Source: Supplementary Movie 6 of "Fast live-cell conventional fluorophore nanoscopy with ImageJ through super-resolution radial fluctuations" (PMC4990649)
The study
The authors present SRRF, an image analysis method that computes one sharper image from a short series of ordinary fluorescence microscope frames, and test it on simulated data, fixed cells and living cells.

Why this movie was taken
It is one of a set of movies of living Jurkat T cells (a human T cell line) placed on coverslips coated with different stimulating antibodies, to emulate an immunological synapse. Here the coating is anti-CD28 alone. The cell transiently expresses LifeAct-GFP, which labels actin (shown in grey; brighter means more signal). Left panel: conventional TIRF, which shows the part of the cell close to the coverslip; each frame is the average of 100 raw frames. Right panel: the SRRF image computed from the same 100 raw frames. Raw images were taken at 100 per second, giving one movie frame per second; the printed clock runs from 0 to 50 s. Intensity was normalized for display. Scale bar 5 µm.

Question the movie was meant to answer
How does the actin cortex of a T cell on anti-CD28 move and rearrange over time, and what can be seen of it in each of the two panels?

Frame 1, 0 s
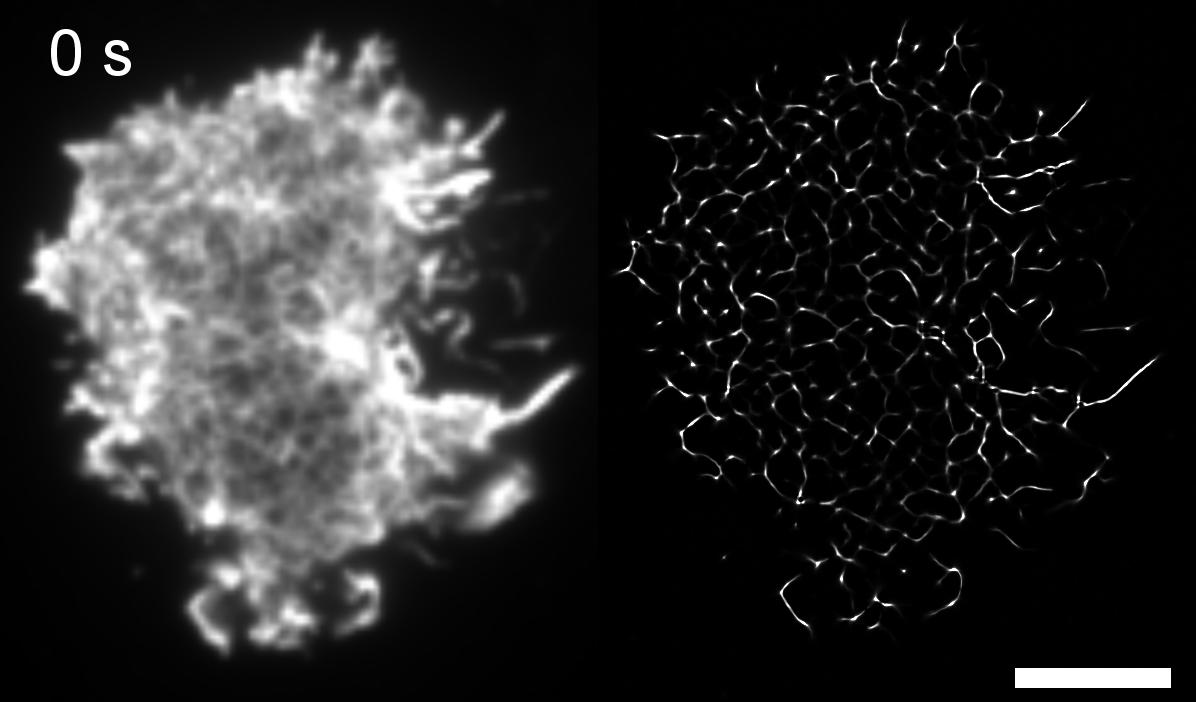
The Jurkat cell is pressing its actin cortex, the filament meshwork beneath the plasma membrane, against a surface that engages CD28 only. In T cells generally, Arp2/3 builds branched networks, formins build linear filaments, and cofilin and myosin II take apart and pull on them. Stimulation through the T cell receptor typically drives a spread, ring-like lamellipodium with inward flow and an actin-poor centre. CD28, a costimulatory receptor, can reach actin through PI3K and Vav1, so the movie asks what cortex forms, and how quickly it rearranges, without deliberate receptor triggering.

The cell is already spread, its footprint roughly 14 µm wide without the longest spike and 20 µm long, but has no continuous peripheral actin ring. LifeAct-GFP instead reports a mesh across the whole footprint, somewhat dimmer in the interior, with dense patches, one off-centre focus, curved ruffle-like loops at the margin, and filopodium-like spikes concentrated along one side. This patchy edge suggests local protrusion rather than symmetric spreading, though one frame cannot show direction.

TIRF shows the mesh as haze with dark pores; SRRF resolves it into thin strands enclosing compartments of about 1 µm. These strands are probably bundles or dense ridges, and the gaps between them need not lack actin: SRRF reduces even the dense focus to a few dots.

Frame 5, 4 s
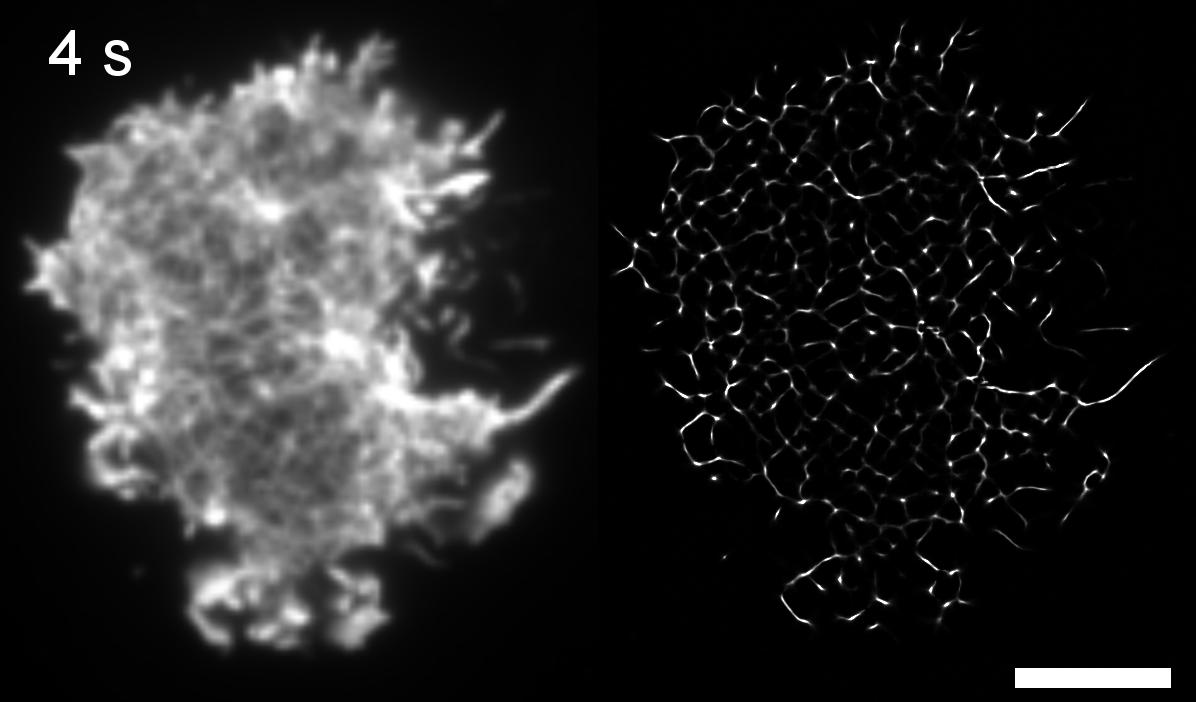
The cortex is remodelling within a nearly fixed footprint: over 4 s actin density shifts locally while most of the margin, including the long filopodium-like spike, holds its position. That spike is probably a crosslinked bundle attached to the coverslip.

The fastest change is in the lobe at the lower margin, where one compact patch brightens and broadens over successive seconds into the neighbouring loop, and the opposite loop partly fills in. Local Arp2/3-driven assembly would fit, but so would a ruffle settling into the TIRF field. Meanwhile the ruffles at the upper spiky margin dim, and a dense spot forms in the upper interior by 2 s and persists, so gain and loss coexist without a coordinated inward wave.

Interior strands change their connections while the mesh survives, suggesting turnover or sliding of filaments. SRRF shows this rewiring best; TIRF shows the patches gaining density, which SRRF renders as a few short strands.

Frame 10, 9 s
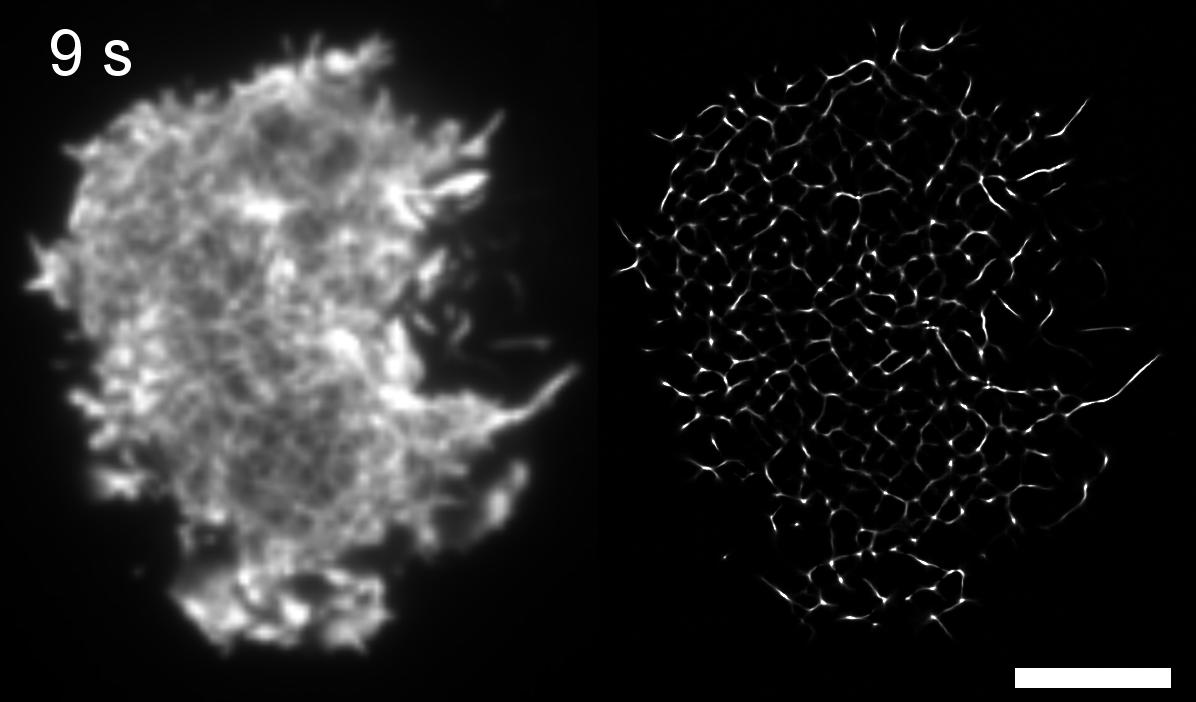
The cortex is dismantling one ruffle while extending another, so local actin turnover still outpaces any change in overall spreading. The loop on the lower left flank thins over about two seconds, opens by 7 s and leaves one dense patch at its outer end. Its SRRF contour breaks into short pieces at the same time. Filament disassembly is one explanation; the membrane fold peeling out of the TIRF field is another. The dense spot just inside the margin between this loop and the lower lobe also fades.

Meanwhile the lobe pushes a pointed corner outward from about 6 s, and its patches join by 8–9 s, with strands now bridging its upper side. Branched assembly is a plausible driver, but adhesion of an existing ruffle would look similar.

At the top margin, two spikes give way to a dense patch lying along the edge, perhaps by folding over or merging. The long spike barely moves, supporting stable attachment. The interior mesh keeps rewiring without clearing centrally.

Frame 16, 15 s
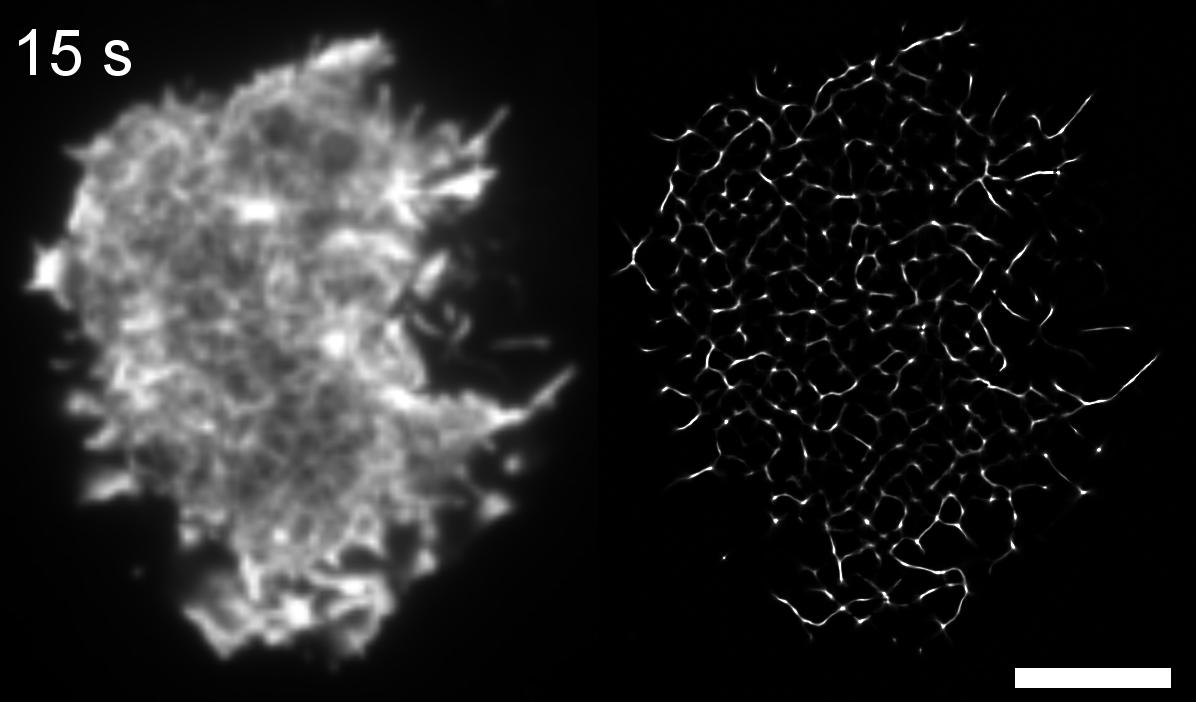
The cortex is now consolidating loose actin into fewer, denser ridges, most clearly in the lower lobe, whose pointed corner creeps outward until about 11 s and then thins or pulls back by about 0.4 µm. From about 10 s a short bar joins lobe to body; the haze around it then clears, dark gaps widen, and by 15 s curved ridges and a compact patch dominate the lobe. Filament bundling with loss of the branched mesh between could do this, but so could the membrane there lifting out of the TIRF field. Along the adjacent body margin, a small actin loop closes from about 12 s, and beside it a thin arm reaches outward and ends in a compact patch that builds up from 12 to 15 s, probably a local protrusion or a fold touching down.

Elsewhere, the lower right ruffle breaks into separate spots within about two seconds, the left spikes draw together into one patch, and the dense patch at the top margin elongates into a ridge. An arch gathers inside the right margin by 13–15 s, while the off-centre focus below it becomes more compact. Myosin pulling is possible, but no myosin is labelled. SRRF traces the ridges and arch as longer continuous strands; TIRF better shows the lost haze. The long spike still holds, and no cell-wide inward flow is visible.

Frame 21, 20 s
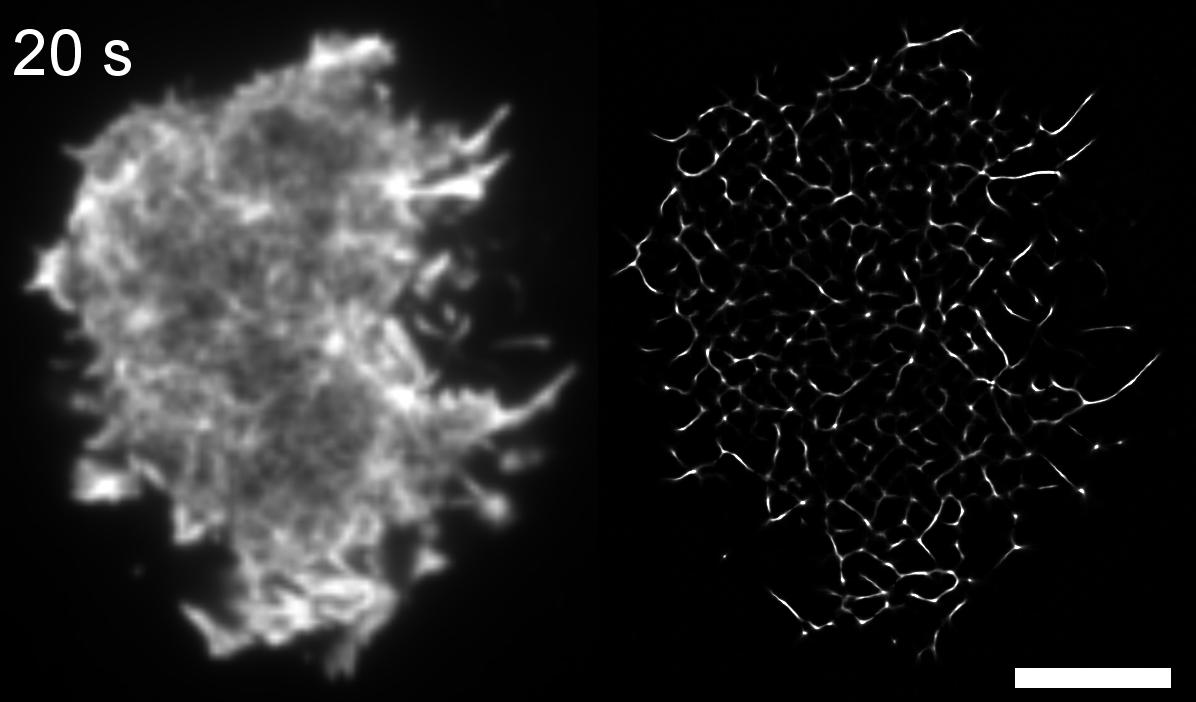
The cortex is losing dense actin structures in its interior while building up several sites at the margin. The patch that formed in the upper interior at about 2 s thins to a faint bar, the arch inside the right margin dissolves, and the off-centre focus shrinks. These structures fade roughly where they sit, so disassembly or debundling, perhaps by cofilin, fits better than inward transport, though a small lift out of the TIRF field remains possible.

At the edge, the dense patch on the lower left flank broadens and brightens from about 17 s, with a thin strand tying it to the body. The right-margin ruffle sharpens into parallel ridges. Inside the upper left margin a band gains density from about 17 s and curls into a small loop by 19–20 s, clearest in SRRF. The lower lobe, whose corner had drawn back, now protrudes elsewhere: a prong extends about 0.5 µm outward, mostly at 16–17 s, while ridges behind it become cross-linked and fill the gap to the body. Local protrusion therefore continues without symmetric spreading.

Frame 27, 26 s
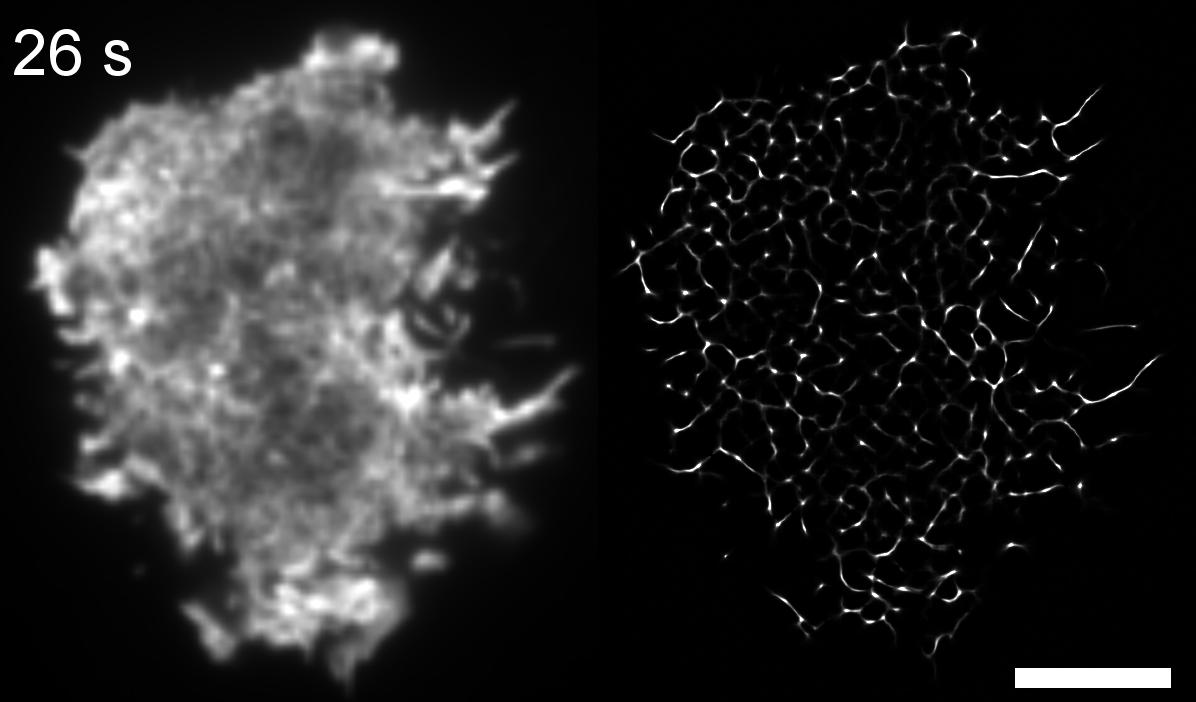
The cortex shifts its dense actin toward the left half of the cell, where compact foci assemble while the off-centre focus dims to a small remnant. That focus fades in place to a minimum at about 24–25 s without vanishing, continuing the earlier dismantling. Near the left margin, a diffuse patch condenses into a sharp punctum at 23–24 s, a second punctum brightens from about 22 s, and a third appears farther inside at 25–26 s. They arise separately rather than travelling from the dimming focus. In primary T cells, WASp and Arp2/3 build similar foci at receptor clusters, but the same study did not detect such foci in Jurkat cells stimulated through CD3 (PMC4355629). CD28-linked sites or endocytosis are possible here, but small membrane dips toward the coverslip could look alike.

The band inside the upper left margin gains density to a peak near 25 s as it spreads inward, while its small loop closes into a ring in SRRF. The parallel right-margin ridges give way to small linked loops, and the lower left patch shrinks. The lower lobe's ridges merge into a dense mass in TIRF, which SRRF breaks into short pieces, and a dim sheet spreads beyond the lobe's right edge. The footprint begins to grow slightly through such local gains. The long spike still holds.

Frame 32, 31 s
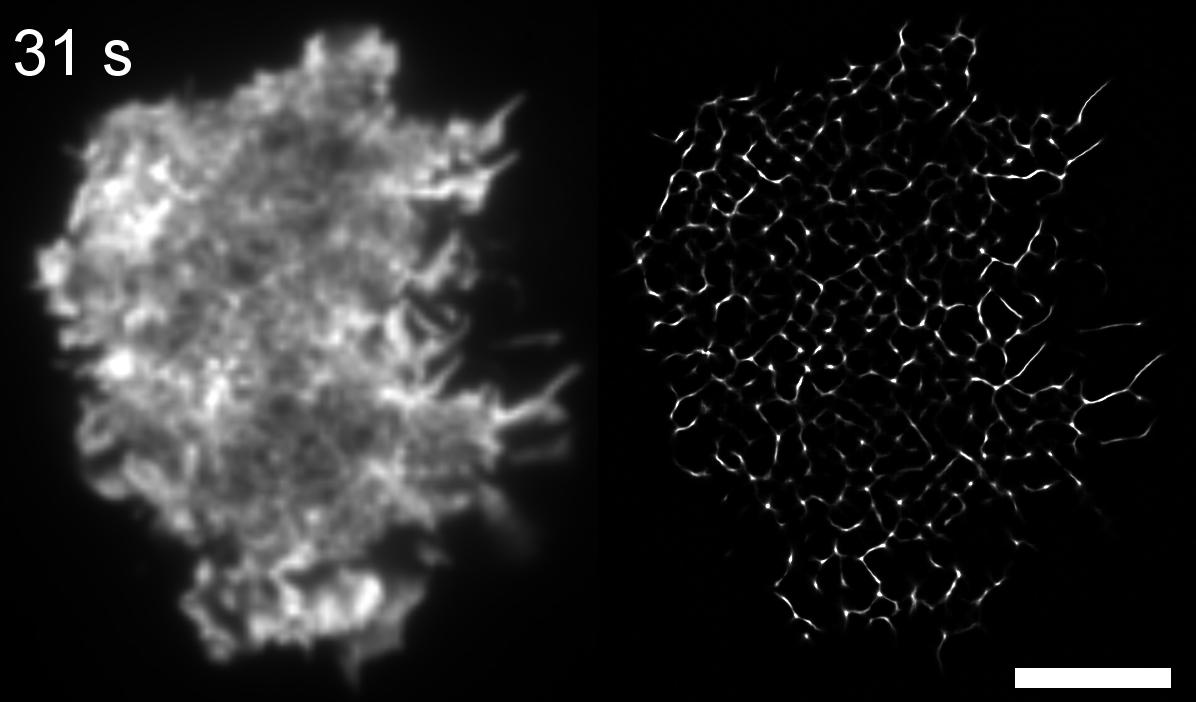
The cortex is turning over its left-side foci within seconds, and each follows its own course, so they are not maturing together. The sharp punctum near the left margin softens and fades from about 28 s, while the second broadens and brightens. The third gives way to a cluster of small spots by 28 s, which gathers into an elongated patch by 31 s. A punctum that seeds new branched actin beside itself could do this, as could a fluctuating membrane dip. The off-centre focus, dimmed but not lost, brightens again at the same spot by 28–29 s, which suggests a site that outlasts its actin; whether CD28 marks it is unknown, because CD28 is not labelled.

Inside the upper left margin, the outer part of the band dims while the actin just inboard brightens to 30–31 s, and its SRRF ring opens, so that ring was transient. The dense node inboard of the long spike thins as a short outward spike appears beside it, perhaps by rebundling. A star-like junction forms in the lower right interior.

On the lower left flank, the outlying patch dims while actin fills the bay between it and the body. The lower lobe's left side fills in and links to its outlying prong, while the gap behind its right side widens, consistent with uneven attachment. The long spike persists, now with a side prong.

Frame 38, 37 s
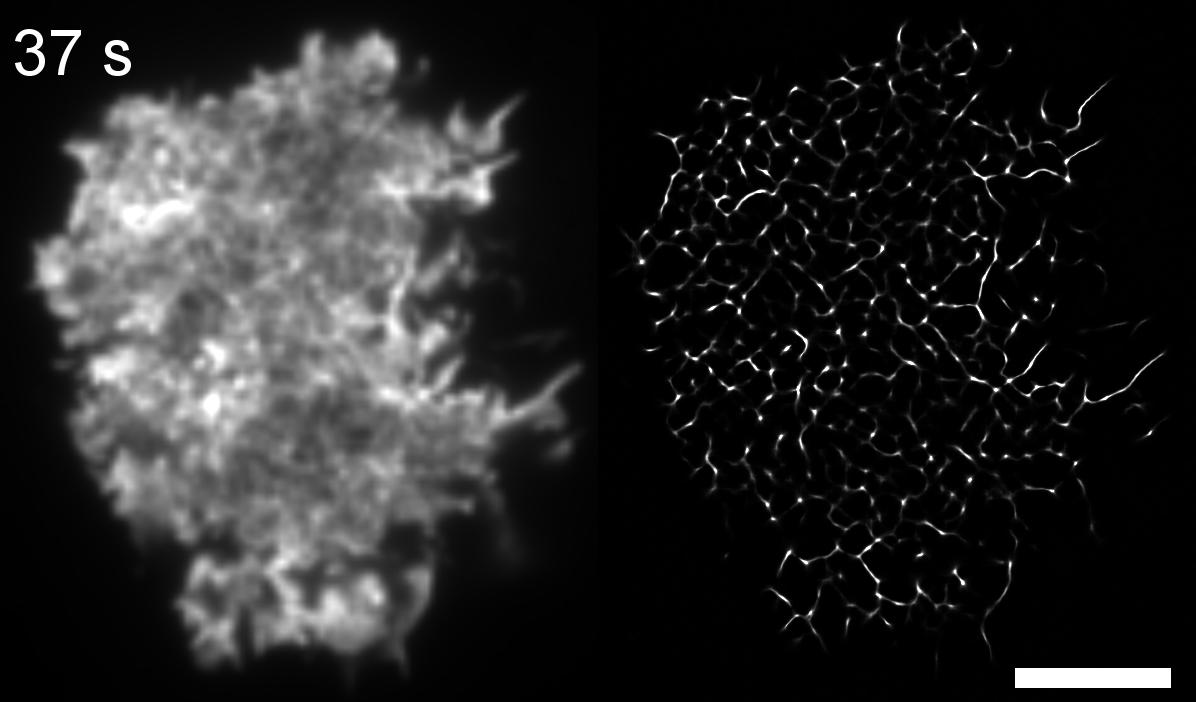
The cortex is reorganising local actin into compact foci and continuous edge ridges, with only slight net spreading. The elongated patch left by the third focus resolves into two puncta by about 33 s. The lower punctum stays sharp, while the upper becomes a small cluster around a dim centre by 36–37 s. New branching around a dissolving core could produce this, as could a changing membrane dip. The second punctum, nearer the left margin, spreads and dims, and the off-centre focus fades again from about 34 s.

The upper left band disperses, and a short dense ridge forms at its lower edge by 36–37 s. At the right margin, linked loops straighten into one longitudinal strand from 33–34 s, clearest in SRRF. Bundling or tension could align it, but a fold pressing into the TIRF field would look similar.

On the lower left flank, a thin, dim sheet slides outward by about 0.7 µm, perhaps a small lamellipodium or a bleb-like bulge. The lower lobe loses density in its brightest patch as a curved strand along its right edge reaches toward the body, probably a membrane edge re-adhering around the gap. The lower right star-like junction fades, so it was transient; the long spike persists although the loop beside it breaks up.

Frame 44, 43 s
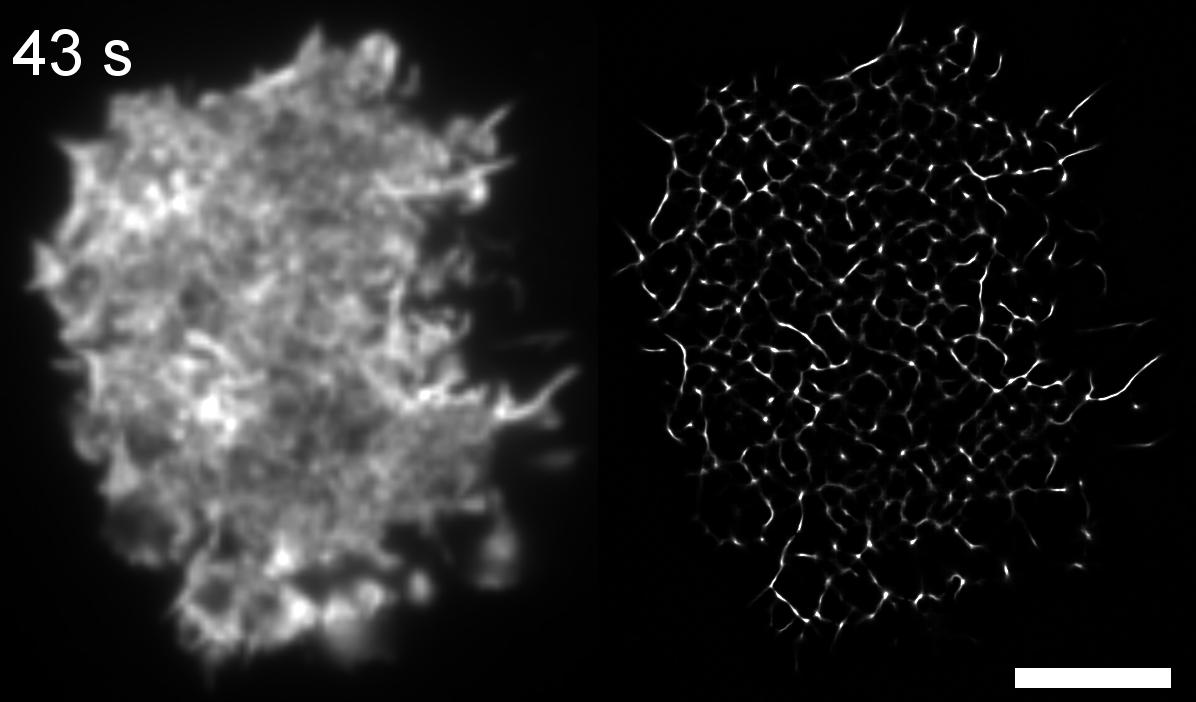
The cortex is recasting one of its left-side foci into curved ridges while the lower lobe loses part of its contact with the coverslip. The small cluster around a dim centre opens from about 40 s into arcs, and SRRF resolves one as a long strand running inward by 43 s. The punctum below it stays in place but broadens and gains satellite spots. Actin assembled at the cluster may be spreading outward and bundling, though a widening membrane dip could look the same.

The lower left sheet advances a further 0.9 µm, fastest at about 0.25 µm per second near 38 s, then thins behind its front from about 41 s, leaving a curved rim around a dim centre. A lamellipodium losing its rear mesh or a bleb gaining a cortex could look like this; no membrane marker decides.

The lobe's curved right edge holds until 39 s, then within a second shrinks to an isolated patch, so the re-adhesion did not last. Detachment or retraction fits this speed. Meanwhile a node brightens where the lobe joins the body, and beyond the lower right margin a patch flares within about two seconds at 40 s, where only a dim strand lay before, probably a ruffle touching down. The short upper left ridge disperses into spots, while edge ridges sharpen along the upper left and top margins. The long spike still holds.

